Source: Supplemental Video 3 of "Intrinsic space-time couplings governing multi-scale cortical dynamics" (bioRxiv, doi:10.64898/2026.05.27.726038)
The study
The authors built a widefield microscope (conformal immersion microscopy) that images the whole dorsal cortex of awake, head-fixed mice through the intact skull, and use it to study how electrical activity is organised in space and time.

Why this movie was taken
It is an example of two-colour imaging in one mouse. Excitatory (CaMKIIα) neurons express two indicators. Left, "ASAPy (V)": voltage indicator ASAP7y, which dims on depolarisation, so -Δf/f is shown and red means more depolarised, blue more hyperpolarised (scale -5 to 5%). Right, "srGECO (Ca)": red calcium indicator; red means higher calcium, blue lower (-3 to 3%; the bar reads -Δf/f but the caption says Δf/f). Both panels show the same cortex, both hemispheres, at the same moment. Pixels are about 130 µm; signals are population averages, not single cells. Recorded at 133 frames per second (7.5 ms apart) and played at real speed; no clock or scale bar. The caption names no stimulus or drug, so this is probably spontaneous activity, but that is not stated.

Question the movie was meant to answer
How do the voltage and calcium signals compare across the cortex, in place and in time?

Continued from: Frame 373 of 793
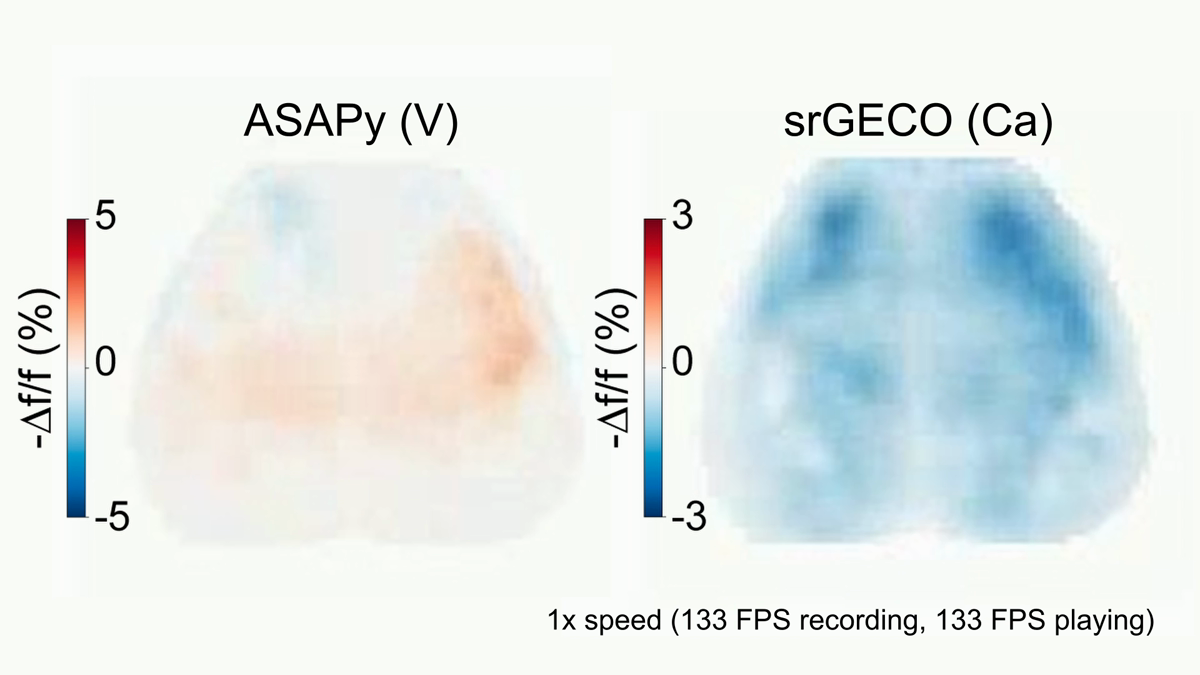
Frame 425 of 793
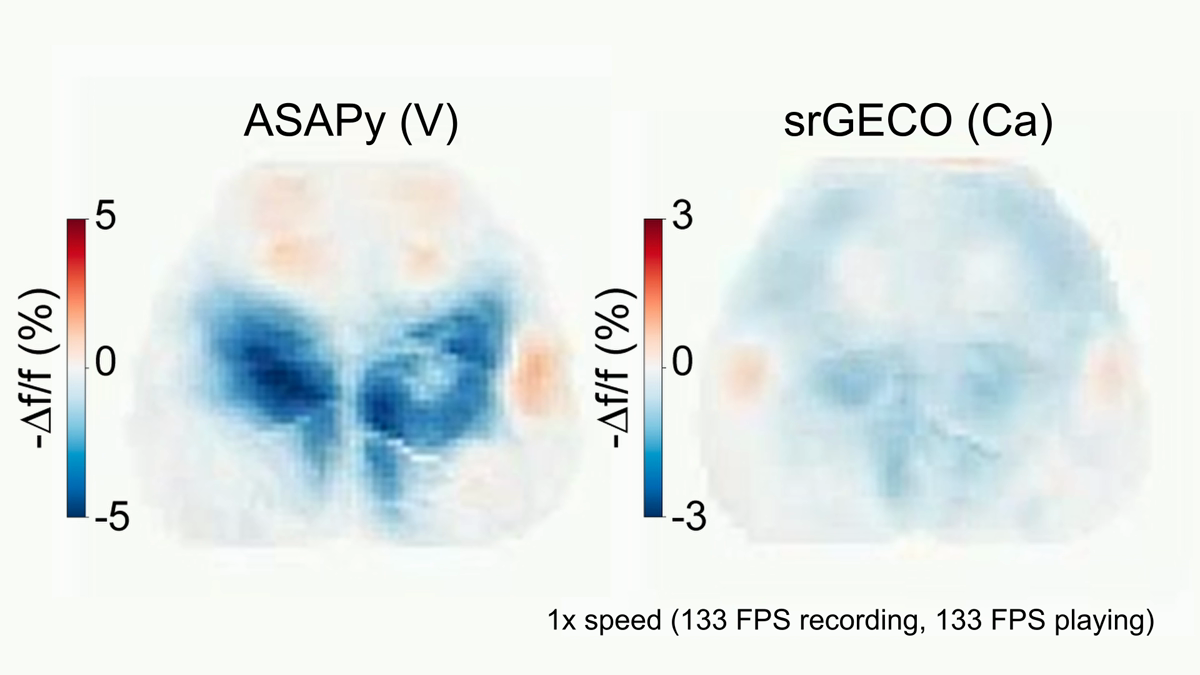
Excitatory neurons of central cortex, probably limb sensorimotor areas, have dropped into deep hyperpolarisation on both sides within two movie frames, with a limb running back beside the midline, probably retrosplenial. Earlier bursts mostly opened in the frontal-anterolateral strip; frontal cortex is now mildly depolarised, so withdrawal of excitatory drive can begin in different networks. It ended a long quiet period, well over a second, in which ASAP7y showed only weak fluctuation and, just before, mild central depolarisation. One hemisphere has a less hyperpolarised core, suggesting that local circuits modify shared drive.

In that quiet period calcium surged to about 2% in both probable visual areas and stayed up for roughly 0.4 s, although depolarisation there was under 1%. At the same time a vessel-like pattern along the midline appeared in the voltage map, and it reversed sign when calcium later fell broadly. Blood on the cortical surface can shade fluorescence in wide-field imaging without any change in activity [PMC12119086], so part of this calcium signal may be vascular; masked spiking is not excluded.

Calcium now dips weakly in central and medial zones, as a trough that has only just begun should give.

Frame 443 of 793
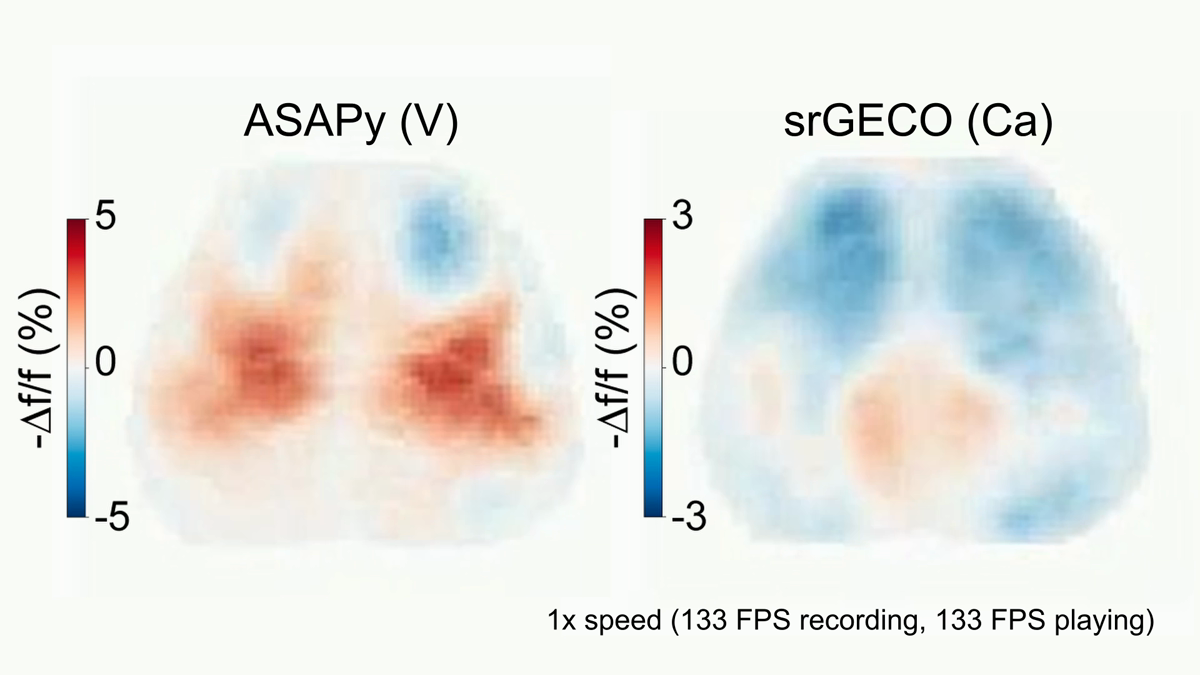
Excitatory neurons of central cortex and the frontal-anterolateral strip are swinging in rapid alternation. After the central trough the strip fell deeply around a depolarised central core in one hemisphere; central cortex then fell to the bottom of the scale on both sides while the strip's edge depolarised. Broad depolarisation followed, then the widest trough so far, taking strip and central cortex together and, in one hemisphere, reaching probable visual cortex. Central cortex is now strongly depolarised on both sides, with frontal remnants still low. Staggered thalamocortical drive, sharpened by local inhibition, could produce the opposition; a shared loss of drive could produce the cortex-wide trough.

srGECO mostly copies the preceding voltage map. Paired central dips followed the central trough, strip calcium fell after the strip's trough and rose after its depolarisation, and the visual area that had hyperpolarised on one side alone then lost calcium on that side alone. This strengthens the case for spike-linked calcium. The widest trough brought only a weak dip overall, perhaps because little spiking remained to lose. The present calcium rise around retrosplenial cortex lies behind the main depolarisation.

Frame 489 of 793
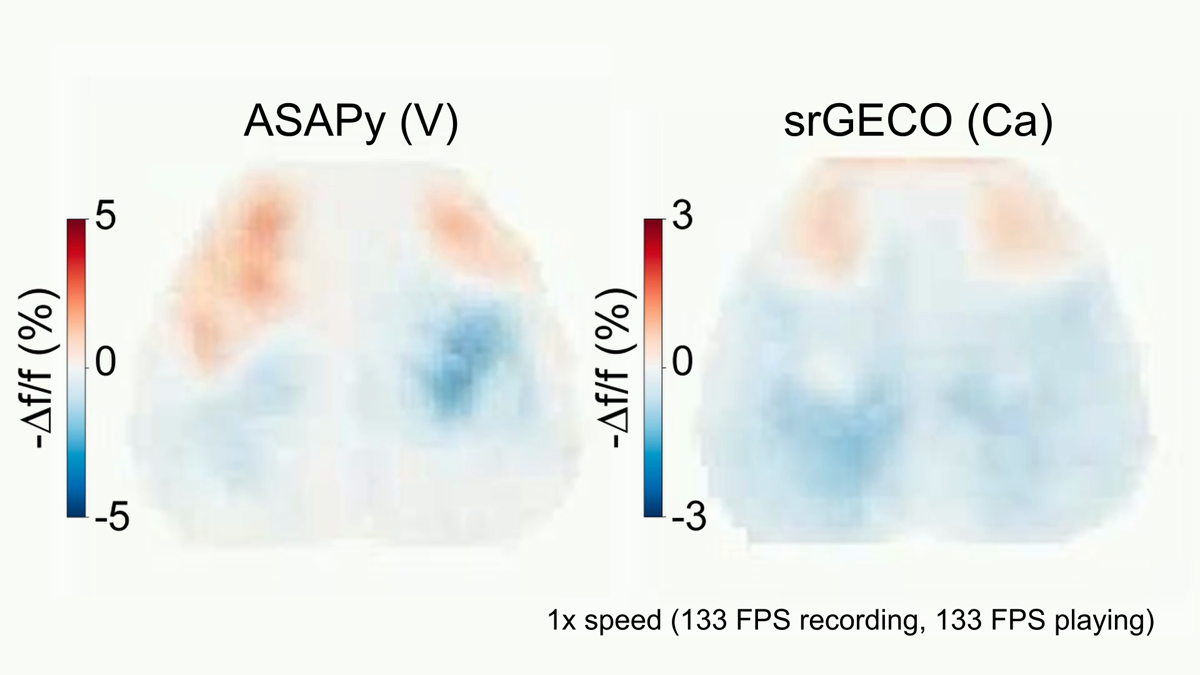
Excitatory neurons of the frontal-anterolateral strip have resumed a strong oscillation after nearly a second of mild, broad depolarisation. ASAP7y showed a deep trough in both strips, a rebound of 2% or more, another trough, depolarisation, and a further double trough; the strip is now depolarised again while central cortex hyperpolarises, more in one hemisphere. Peaks recur about every eight movie frames, near 4 Hz, as in the earlier rhythm, so the same loop has probably been re-engaged. Thalamocortical drive probably recruits both sides together, with local or callosal input shaping each side's central response.

Central calcium surged on both sides straight after the earlier central depolarisation and outlasted it, then resolved into paired foci again as central cortex depolarised a second time. In the strip, calcium dipped after each deep trough, rose after or with each depolarisation, and now rises as the strip depolarises again. Its quick fading between cycles fits clearance over tens of milliseconds to a few hundred, with no need for special filtering. A small lateral calcium focus followed a depolarised patch on one side.

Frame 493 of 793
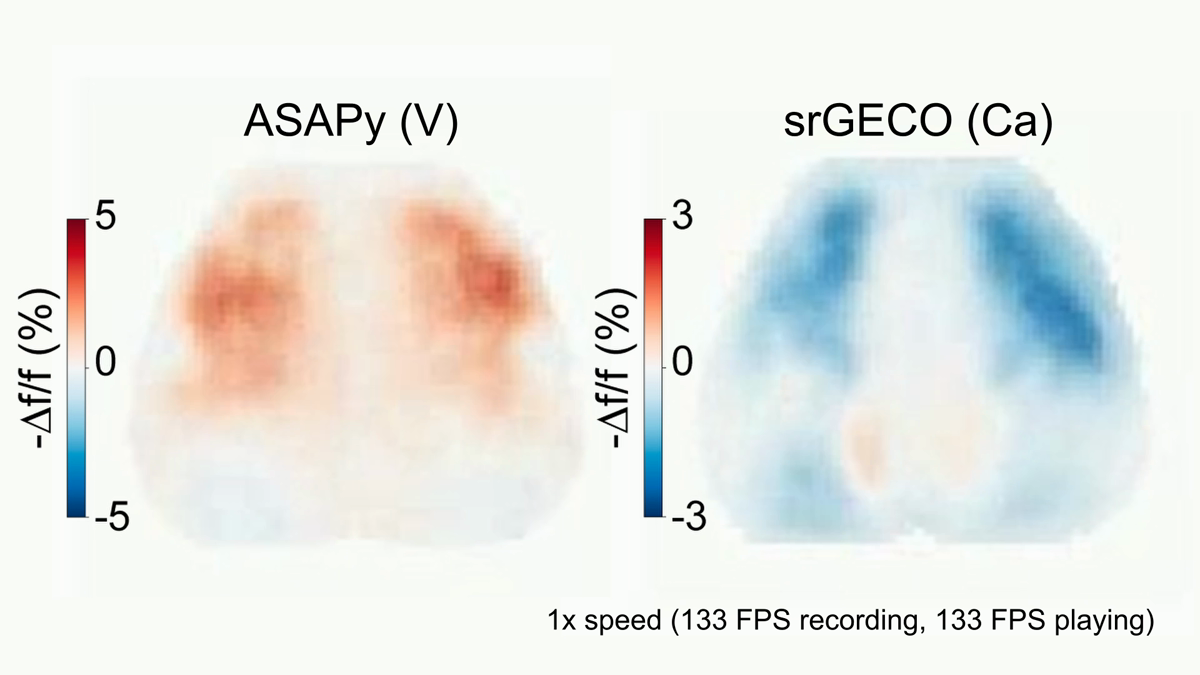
Excitatory neurons of the frontal-anterolateral strip dropped into one of their deepest troughs on both sides, then rebounded together with central cortex into broad depolarisation, strongest in matched lateral foci. ASAP7y approached the bottom of its scale in the strip, and the central hyperpolarisation moved from one hemisphere to the other as the trough spread back. Drive was probably withdrawn and then restored through shared thalamocortical loops, where hyperpolarisation can prime T-type calcium channels for rebound bursts. Trough and rebound are two movie frames apart, so the reversal probably took no more than about 65 ms.

Calcium followed one step behind voltage. srGECO first dipped centrally on both sides, where voltage had just been low, more so in one hemisphere, and then dipped along both strips just as voltage there turned positive. Reduced spiking during each trough, with continued calcium clearance, explains this well. The central dip was nearly equal on the two sides although the preceding central trough was not, so sidedness is only partly preserved. The small medial posterior calcium rise, probably retrosplenial, lacks a clear voltage counterpart.

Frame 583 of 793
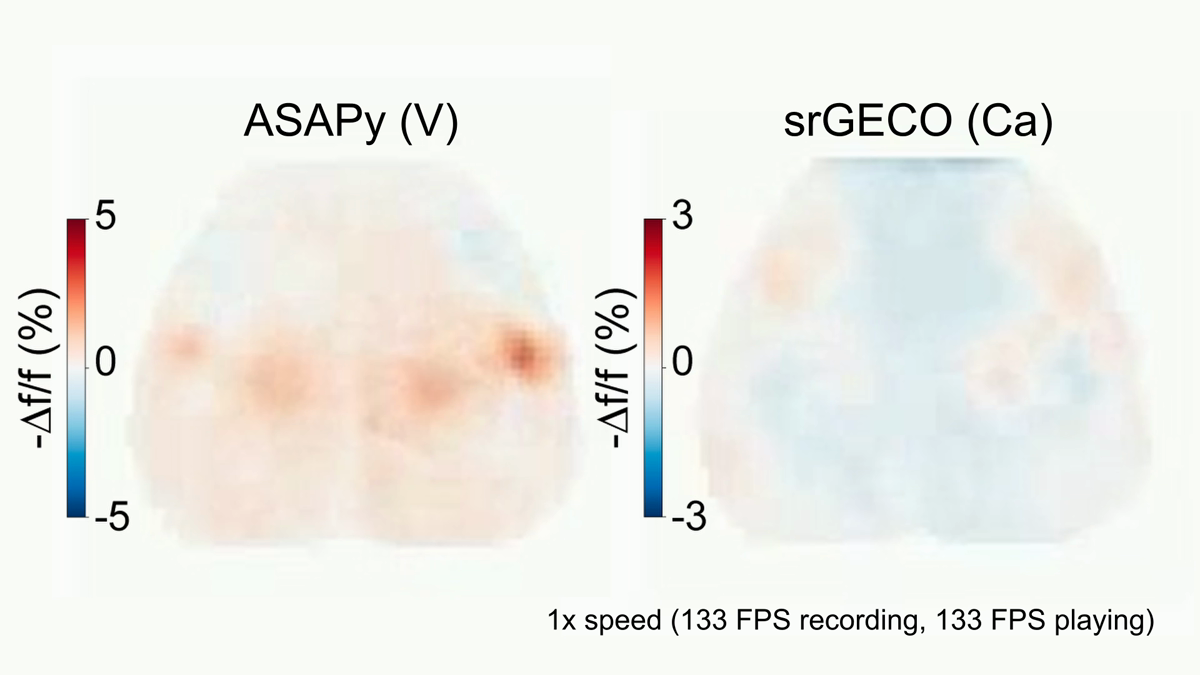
Excitatory activity has settled on paired central foci, probably limb sensorimotor cortex, with a lateral focus stronger in one hemisphere, after two phases. First came a long quiet strip with weak dips. Then medial posterior cortex, probably retrosplenial, swung repeatedly between depolarisation and hyperpolarisation and drew in both probable visual areas, before the strip fell, recovered and fell again. Visual and retrosplenial cortex oscillate together in other awake mice [PMC12894671], so a posterior loop, partly separate from the frontal one, is plausible.

Calcium followed several of these events. Medial posterior and visual calcium fell with the posterior troughs, deepest where voltage was lowest. After a small strip depolarisation, strip calcium rose mainly on the side that had depolarised more, consistent with a spiking threshold that exaggerates asymmetry. Other calcium events do not fit. Visual calcium surged to 2 to 2.6% with voltage at or below 1%, and later calcium rose across the cortex for about 0.3 s while a vessel-like pattern appeared in the voltage map. An earlier broad fall came with that pattern reversed. Those events probably include a blood or motion component.

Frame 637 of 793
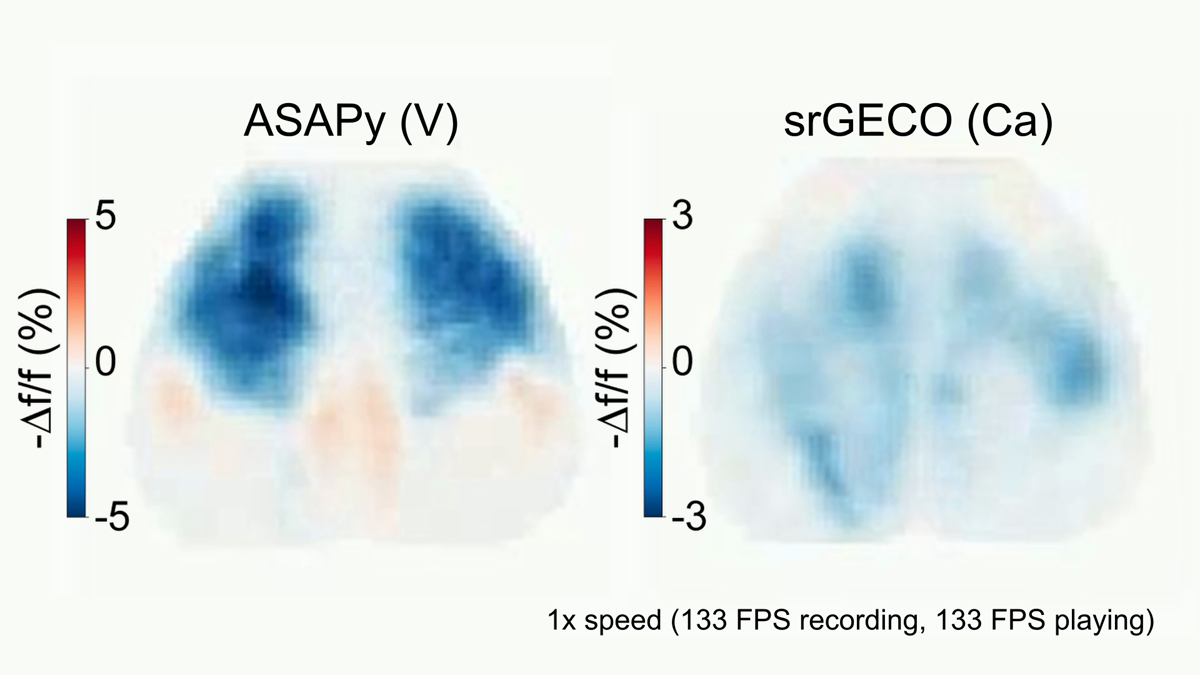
Excitatory neurons of frontal and anterolateral cortex have fallen into a very deep bilateral trough that reaches central cortex, further on one side, as the second trough of a burst. After scattered weaker events and some half a second of mild depolarisation, central cortex depolarised while small medial frontal patches dipped. The strip then fell on both sides, medial posterior cortex, probably retrosplenial, followed, and the strip rebounded while medial frontal, lateral and posterior patches hyperpolarised. Only then did the present trough open. Loss of excitation seems to pass between frontal and medial posterior networks, perhaps through cingulate-retrosplenial connections or shared thalamic input.

srGECO does not yet show the new trough. It dips in medial frontal cortex, at a lateral site and along an oblique posterior band, almost a copy of the hyperpolarised patches of two movie frames ago. Likewise, retrosplenial calcium fell deeply just after its voltage did. Calcium therefore records where spiking has just fallen. Earlier, calcium rose over most of the cortex for about half a second with voltage near baseline and a vessel-like midline pattern in the voltage map, so a blood or motion component is likely in that slower rise.

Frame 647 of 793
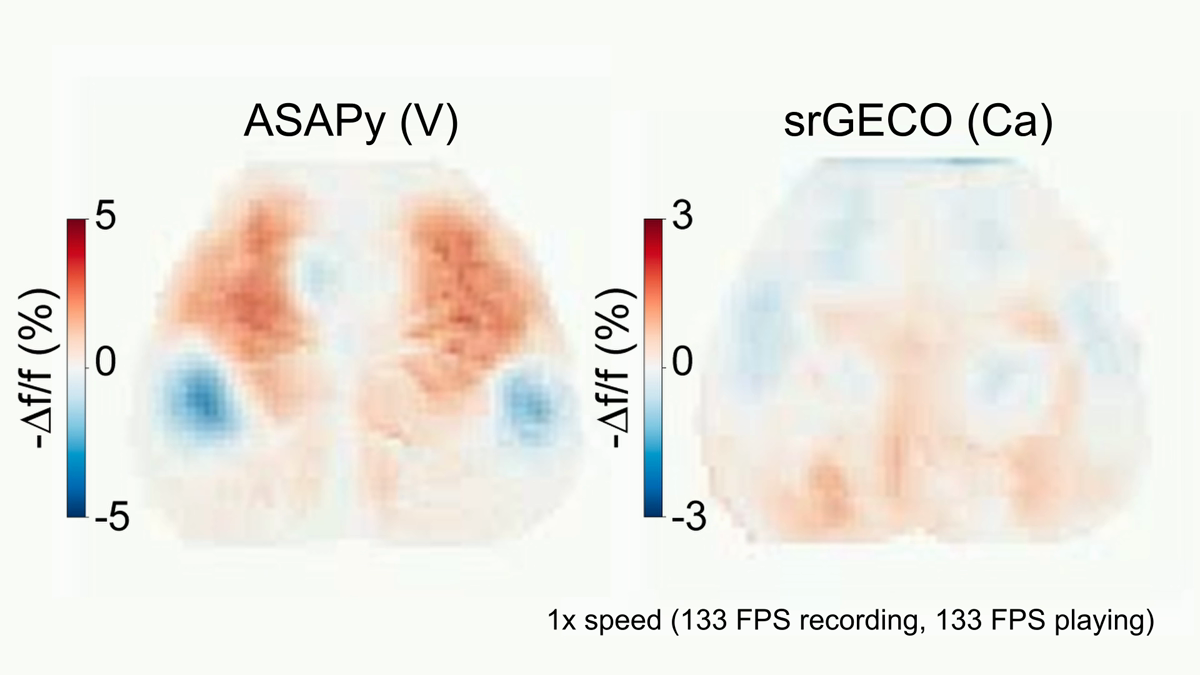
Excitatory neurons of frontal and anterolateral cortex went from one deep trough to another and have rebounded again, with calcium trailing voltage throughout. The first recovery began in compact medial-frontal and lateral foci, strongest laterally in one hemisphere, beside a central focus that hyperpolarised on that side, and spread into broad depolarisation. The second trough then took the whole strip and central cortex, near the bottom of the scale, and lasted at least two movie frames before the present rebound. Paired posterolateral foci are now hyperpolarised beside the depolarised strip, suggesting separately timed thalamic drive.

srGECO first dipped across the territory of the first trough, then rose in the foci that had recovered first, most where ASAP7y had been strongest, with a dip at the hyperpolarised central site. It hardly changed as the second trough opened and then fell by 2% or more across that same territory, including a central patch whose voltage had been low one image earlier but was already recovering. This is expected if spiking stopped, then resumed, with calcium entry and clearance following. Fine vessel-like lines in the voltage map leave some motion or blood signal possible.

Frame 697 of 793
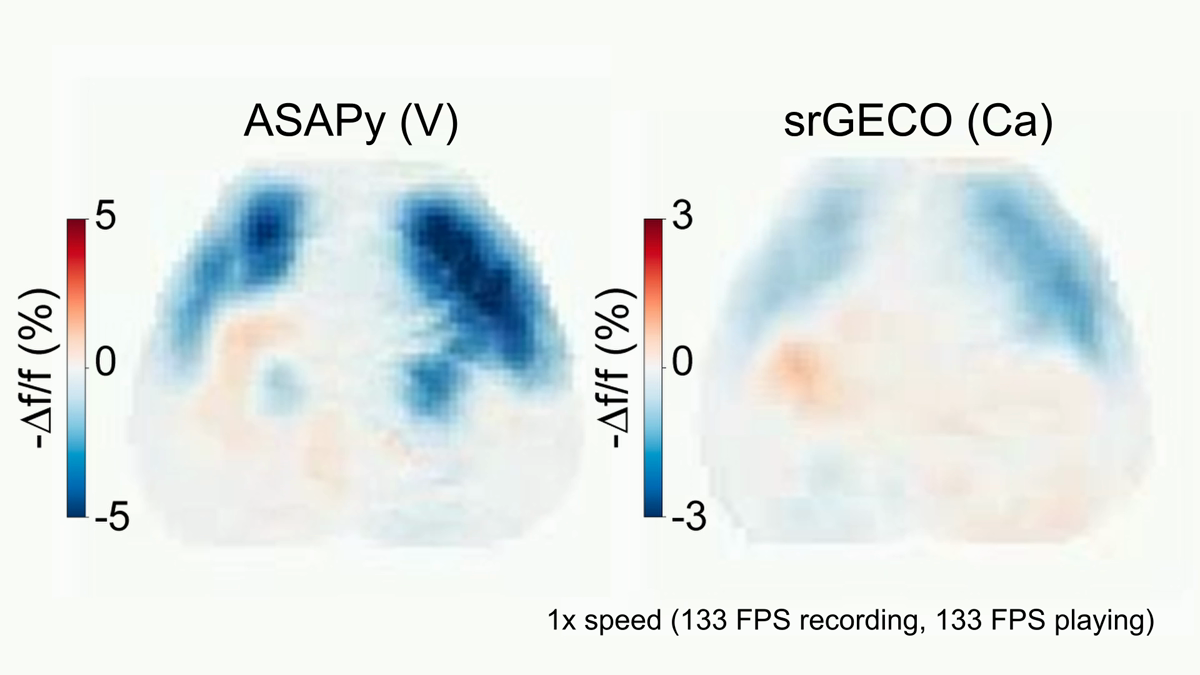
Excitatory neurons of the frontal-anterolateral strip have gone through one more trough, a long quiet spell and a fresh collapse. After the last rebound, central cortex hyperpolarised on one side, then a deep trough formed further back along both strips and in the opposite central cortex. A weak strip trough followed, then nearly a second of mild depolarisation with no large swing. A lateral patch hyperpolarised in one hemisphere, the strip depolarised clearly, paired central foci followed as the strip began to sink, and both strips are now deeply low, deepest on that side. Local loss of drive may have preceded shared thalamocortical withdrawal.

Calcium trailed the early swings: strip calcium surged after the rebound, dipped over the posterior strip after its trough, then rose again and outlasted the returning voltage by about 0.2 s. Paired central foci rose while the voltage there was mildly positive. During the quiet spell calcium rose briefly in both probable visual areas and then sank slightly everywhere, with little matching voltage, which leaves a slow or non-neuronal component possible. The present strip dip, deeper on the same side as the voltage, already appears with the trough, which had started one image earlier.

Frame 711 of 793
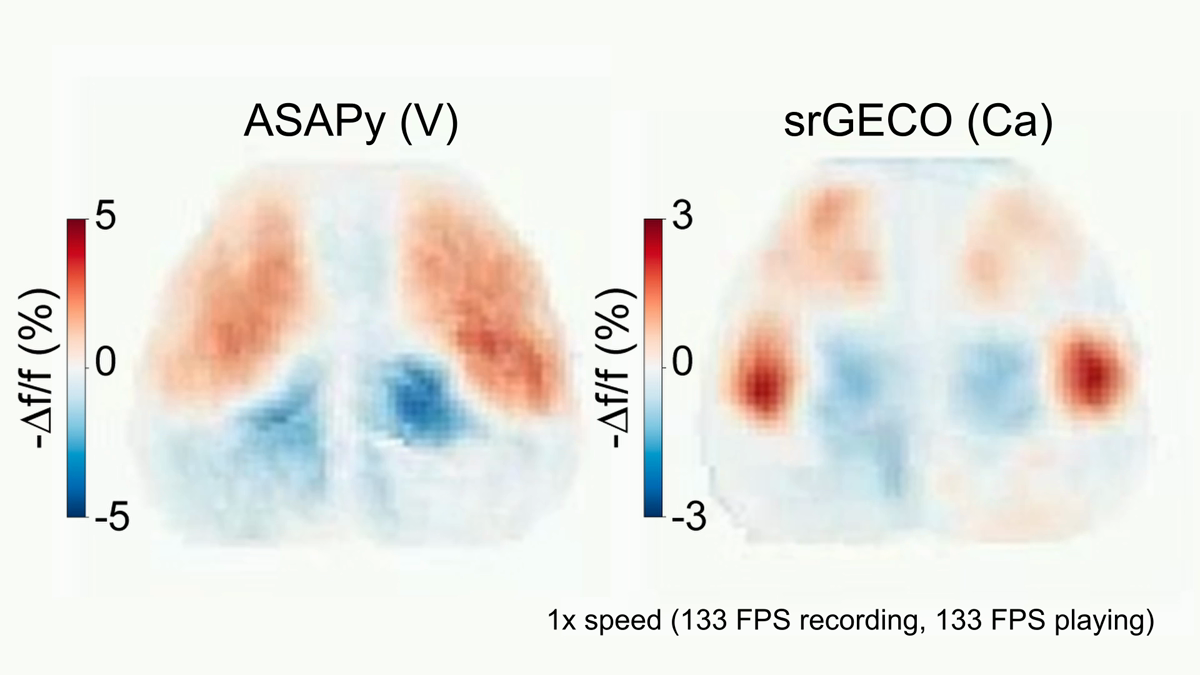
Excitatory neurons of the frontal-anterolateral strip have passed from trough to strong depolarisation, to baseline, to a trough at the bottom of the scale, and have kept alternating since. As the strip's edge depolarised again, central cortex on both sides hyperpolarised deeply; both territories then fell together, and the strip has now rebounded broadly while central and medial posterior cortex stay low, deepest in one central focus. Thalamocortical drive was probably withdrawn and restored in a staggered order, frontal areas leading central ones.

Calcium trailed voltage. After the first rebound, srGECO surged along both strips, stronger on the more depolarised side, and was highest once voltage had returned to baseline. A central dip followed the central trough on both sides and still persists. Matched lateral foci gained calcium when the strip's posterior-lateral ends depolarised, faded in the trough, and are now surging again with the new depolarisation, nearly equally despite unequal voltage. Spike threshold or indicator saturation in population terms could level the two sides, though the order within this last step is too fine to resolve.

